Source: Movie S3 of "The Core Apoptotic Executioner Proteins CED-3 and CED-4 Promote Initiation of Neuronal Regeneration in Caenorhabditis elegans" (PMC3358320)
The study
The authors use a femtosecond laser to cut single axons in living C. elegans, follow the neurons afterwards, and test whether genes known from programmed cell death, including the caspase gene ced-3, have any role in the response to injury.

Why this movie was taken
It is the mutant half of a pair; Movie S2 shows wild type. It shows an ALM touch (mechanosensory) neuron in a ced-3(n2433) worm, a point mutation in the caspase active site. The neuron is seen by a fluorescent protein filling the cell, most likely GFP under the mec-4 promoter (the caption does not name the marker). Single greyscale panel. ALM axons in the study were normally cut 20 µm from the cell body; the part still joined to the cell body is called proximal, the disconnected part distal. The worm was held by suction in a microfluidic device. One frame every 10 min, printed clock 10 to 300 min, laser cut at 0 min. Scale bar 10 µm.

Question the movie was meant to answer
What, if anything, do the cut neuron and its severed ends do during the first 5 h after the cut in a ced-3 mutant, and how does this compare with wild type?

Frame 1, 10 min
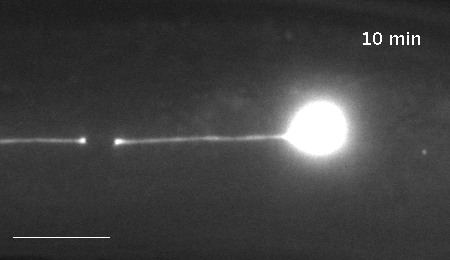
The ALM touch neuron senses gentle touch to the body wall through a single long axon, which runs forward from its cell body along a bundle of microtubules; the cell body supplies proteins and organelles by transport along that axon. The laser has broken this supply line. The distal axon, toward the head, is now cut off from the nucleus, while the proximal stump, about 17 µm long, remains attached to the cell body.

Ten minutes after the cut, both pieces have probably resealed: each still holds its cytoplasmic fluorescent protein right up to the cut, and each ends in a small bright swelling. These bulbs fit membrane closure with some cytoplasm gathering at the tip. The gap is about 3 µm, probably the damaged segment plus slight recoil. The axon on both sides is smooth and unbeaded, and neither end has put out a branch or filopodium. The cell body is rounded and intact in outline, though too saturated to show its interior.

In other work, injury lets in calcium, which helps trigger sealing and regrowth. CED-3 is best known for executing apoptosis; with its active site mutated, the question is whether early outgrowth, reconnection or degeneration depends on its protease activity.

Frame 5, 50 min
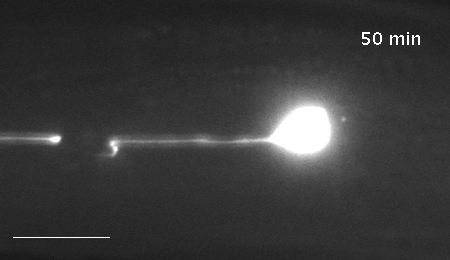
The proximal stump now appears to begin early outgrowth, while the distal axon pulls back. Up to 30 min the stump still ends in a bulb. At 40 min its tip bends sideways, and by 50 min it is a hook about 1-1.5 µm deep with a faint, thin process angled forward. The stump's straight part shortens by less than 1 µm, too little to supply the hook by buckling alone, so some new extension is likely. Its late start fits actin-driven membrane protrusion from a resealed tip, though actin is not labelled here.

The gap widens from about 3 to 5 µm, mostly by 40 min. Measured from the cell body, the distal end recedes by over 1 µm, probably through slow release of axial tension or cytoskeletal loss at the tip. The distal axon remains continuous and unbeaded.

The cell body becomes more teardrop-shaped, perhaps from a change in worm posture or focus. In this neuron, CED-3 protease activity does not seem essential for starting a protrusion; whether it affects timing or extent needs the wild-type comparison.

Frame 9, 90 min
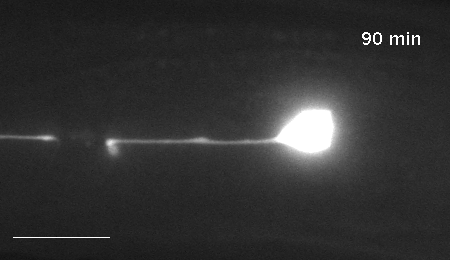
The proximal stump sends out a brief exploratory process, then takes it back. At 60 min the hook has become a small loop with a thin process reaching about 2 µm forward and to the side. By 70 min the process is gone, and the stump carries only a curled lobe that looks smaller and blurrier by 90 min, though some of it may lie out of focus. The neuron can evidently extend membrane without CED-3 protease activity, but this first attempt is not stabilised, perhaps because microtubules have not yet entered it.

The distal end stops receding overall, and the gap stays at 5-6 µm. Its bulb gives way to a tapered tip with a faint wisp by 80-90 min, which could be early protrusion or redistribution of cytoplasm. A separate faint, rounded body, just under 2 µm across at 60-70 min, now sits between the two ends and looks more irregular by 80-90 min. It joins neither end, so it is not a bridge; it is probably axon debris or damaged surrounding tissue. The distal axon remains unbroken.

The cell body grows more angular at its rear, possibly from changing tension or posture; its saturated signal hides any internal change.

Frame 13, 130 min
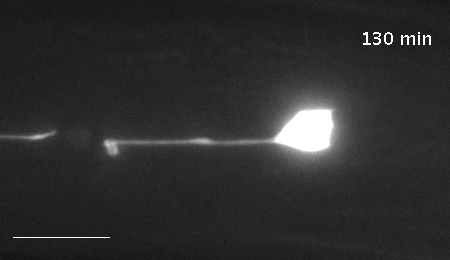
The severed distal axon now makes its own exploratory protrusion, so it can reshape its tip without a nucleus, probably using actin and membrane already on board. Its tip tilts sideways at 100 min. At 110 min a thin, knob-ended process reaches about 2 µm beyond the swelling, narrowing the gap from about 5 to just over 4 µm; at 120 min it is thicker and still extended. By 130 min it has drawn back to a taper and the gap returns to about 5 µm. This supports reading the earlier wisp as early protrusion, though the swelling's thinning and shift away from the gap suggest that some cytoplasm was redistributed into the process.

The rounded body in the gap is now clearer, a smooth disc about 2.3 µm across and larger than at 60-70 min. The distal process stops at its near edge, so it may be an obstacle, although contact alone would not prove that. The proximal stump stays stalled in a tight loop, clearest at 110 min; a remodelling tip may be failing to straighten or turn forward.

A spike at the cell body's rear corner is barely visible at 110 min, reaches about 1 µm at 120 min and is under 0.5 µm at 130 min: a tentative new protrusion, or an existing process near the limit of visibility.

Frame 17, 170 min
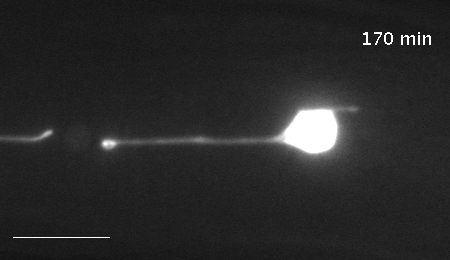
The neuron now grows from the far side of its cell body while its cut tips make no net progress. The spike at the rear corner lengthens from under 0.5 µm at 130 min to about 2 µm at 140 min and 3 µm at 150 min, then pauses until 170 min, its outer end slightly brighter. This stepwise gain favours new outgrowth over a process simply coming into focus, as suggested earlier, though a pre-existing posterior neurite is not excluded. The neuron can therefore extend membrane without CED-3 protease activity; probably the stall at the stump is local, or growth has been diverted.

The proximal loop draws in to a compact bulb by 170 min without advancing. The distal tip bends sharply sideways, becomes knobbed around 150-160 min, then thickens, still probing but not toward the stump: the gap stays near 5 µm. Both segments remain continuous.

The cell body rounds and its front edge shifts rearward by nearly 1 µm, exposing the tapered axon base, perhaps through altered tension or posture.

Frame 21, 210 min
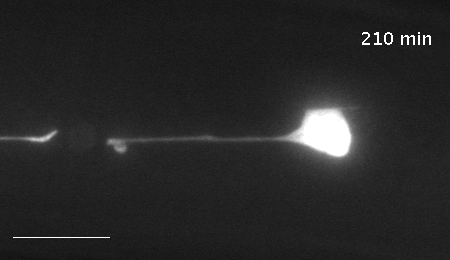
The neuron keeps remodelling its cut tips without advancing across the injury. By 180 min the proximal stump's compact bulb has reopened into a side loop about 1 µm across, with a blunt nub projecting ahead of it. The loop persists to 210 min, becoming smaller and less clearly ring-shaped. The earlier compaction was therefore not a lasting collapse of the loop. Probably the membrane and cytoskeleton keep turning over while the tip stays curled, though microtubules are not visible.

The distal tip holds its bend and becomes more tapered, with cytoplasm thicker at the elbow. It still has no sustained growth, and the gap remains about 5 µm. Neither segment beads or breaks.

The posterior process stops lengthening and loses its brighter end by 180 min, leaving a fainter thread, so outgrowth here has paused too, although defocus could contribute to the fading. The cell body skews rearward, mostly by 210 min, beneath this nearly stationary process. Altered tension or posture could explain that; its front taper is also exposed partly because saturation decreases.

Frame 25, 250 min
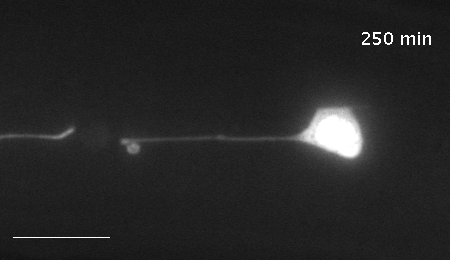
The severed distal axon probes once more and again fails to hold its gain. At 220 min its bent tip sends out a faint process about 1 µm long, narrowing the gap to just over 4 µm. By 230 min the process has gone, and the gap stays near 4.8 µm through 250 min. More than 3.5 h after the cut, this segment can still remodel its tip and shows no beading or breaks. Probably its local actin and membrane supply remains usable, but protrusions are not being stabilised.

The proximal stump keeps its length, measured to a small thickening along the axon, and remains stalled. Its side loop is clearer from 230 min and becomes a small, rounded ring by 250 min, suggesting the tip stays curled instead of resuming forward growth. The posterior process fades without lengthening.

Both segments and the cell body shift rearward together by over 1 µm, so this is worm movement. The cell body's margin emerges from saturation as the signal dims, probably through bleaching or focus; this is not evidence of degeneration.

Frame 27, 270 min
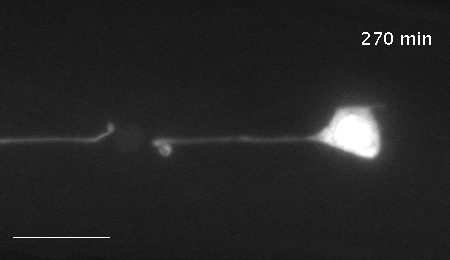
The severed distal axon extends its tip again, first forward into the gap, then sideways. Beyond the elbow, its bent end lengthens by about half a micron by 260 min as a thin taper. By 270 min it has gained nearly another half micron and ends in a small knob turned farther out of line, as it did around 150-160 min. Membrane and cytoplasm probably moved into a local protrusion. The knob lies beside the rounded body, now about 3 µm across and filling most of the gap, so the tip may be turning around an obstacle instead of simply lacking direction.

The proximal stump stays curled, with its ring and blunt nub joined by a clearer neck. The stump measures over 1 µm shorter, but this is probably not retraction: it shortens by a similar fraction, about 8%, on both sides of its small thickening, as expected if the worm's body is compressed along its length or tilted. The distal elbow and stump stay about 6 µm apart, so the gap's narrowing to about 4 µm comes from the distal tip's own extension. No bridge forms.

The posterior process becomes visible again without lengthening, so its earlier fading was probably largely focus rather than loss. The cell body and both axon segments remain intact.

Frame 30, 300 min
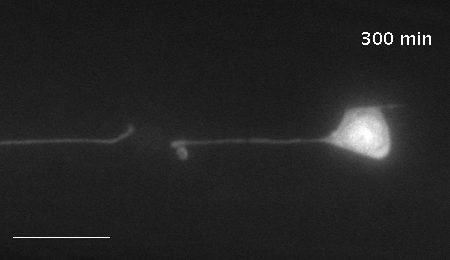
The neuron ends the five hours alive and intact but has not rebuilt its axon. The proximal stump still carries its blunt nub, and the curled side loop has drawn into a smaller oval on a narrow neck. Membrane is probably still being reshaped there without becoming a forward-growing tip. The distal axon keeps its bent end beside the rounded body; its knob persists to 290 min, then looks fainter and straighter, with little or no added length. The gap stays near 4 µm, unbridged, and neither segment beads or breaks.

Both cut ends move rearward by nearly 2 µm but the cell body by only about 1 µm. The gap does not widen as the stump measures shorter, which argues against retraction and again fits body compression or tilt. The posterior process, in sharper focus, is about as long as at 170 min. The neuron dims everywhere at 300 min, probably an imaging change, revealing a brighter centre, probably the nucleus, inside a smooth cell body.

Without CED-3 protease activity, this neuron started protrusions at both cut ends but sustained no growth toward reconnection; only the short posterior process lasted. The wild-type neuron in Movie S2 does not reconnect within five hours either, but its stump carries longer, branching processes. More animals are needed to tie that difference to the mutation.

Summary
The ALM touch neuron carries signals along one long axon supplied by its cell body. Cutting it left a nucleus-free distal segment and an attached proximal stump. By 10 min both had probably resealed, holding their cytoplasmic label behind end-bulbs across a 3 µm gap. The distal end then receded, widening the gap to about 5 µm, mostly by 40 min. The stump hooked sideways at 40-50 min, sent out a 2 µm process at 60 min and lost it by 70 min; afterwards its tip stayed curled, compacting at 170 min and reopening by 180 min. The distal tip probed at 110-120, 150-160 and 220 min without holding its gains, and extended again from 260 min, ending bent. A rounded body appeared in the gap by 60 min and grew from under 2 to about 3 µm. A posterior process appeared at the cell body from 110-120 min, reached about 3 µm by 150-170 min, then stopped. By 300 min the gap was about 4 µm, narrowed by the distal tip's own extension. The neuron and both segments remained intact. Probably membrane and actin drive these protrusions, but neither was labelled.

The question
Answered for one mutant and one wild-type neuron. In this ced-3 neuron both severed ends remained active, but their protrusions were short and few, and they did not reconnect (stump process at 60 min; distal probes at 110 and 220 min; unbridged gap at 90, 170, 250 and 300 min). In Movie S2 the wild-type stump already extends a process by 20 min, reaching about 6 µm by 30 min. That process shortens and regrows repeatedly, mostly 2-6 µm, and branches at 200-220 and 270-300 min. Its first posterior process appears by about 70 min and reaches 7-8 µm; a second follows by 220 min. Wild type does not lastingly reconnect by 300 min either. The mutant neuron therefore starts later and grows less, rather than not at all. This fits other work: a caspase reporter rises about 60% at the cut end within 30 min in wild type but not in ced-3 mutants (PMC6746752), and ced-3 loss lowers the share of cut axons that begin regrowth by 24 h (PMC6079064). One pair of neurons cannot by itself separate a ced-3 defect from normal variation, and 5 h may be too early to judge degeneration.

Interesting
The stump tip curls into a side loop that persists, with one compaction, from about 60 to 300 min (see 250 min). Microtubules may be bending back instead of invading a forward process, or the ring may be a vacuole or swollen membrane. The wild-type distal end also hooks into a knob around 130-170 min, so curling may not be specific to the mutant. Imaging tagged tubulin and a membrane marker in both genotypes would distinguish these.

A posterior process lengthens while the stump stalls (170 min). Nearly all uncut wild-type ALM neurons have a single anterior process (PMC8017444), and both wild-type movies also show posterior outgrowth after the cut, so this is probably a general injury response rather than growth diverted by the mutation. I am fairly confident of real extension, because changes in focus do not track its appearance. Z-stacks before and after axotomy, with mock-cut controls, would test this.

The rounded body occupies most of the gap by 180-300 min and moves with the neuron. Its faint signal stays nearly steady while the axon dims severalfold, so it may not be simply the same cytoplasmic label. The distal tip repeatedly comes within about 1 µm of its edge and bends beside it (110, 220, 270 min). It could be engulfed debris, a tissue vacuole or a laser scar, and might deflect the tip. No comparable lasting body fills the wild-type gap, so a local obstacle is an alternative to the mutation for poor growth here. Confidence in the body is good, in its identity low. Epidermal membrane and engulfment markers, with varied laser energy, would identify it and test whether it obstructs growth.

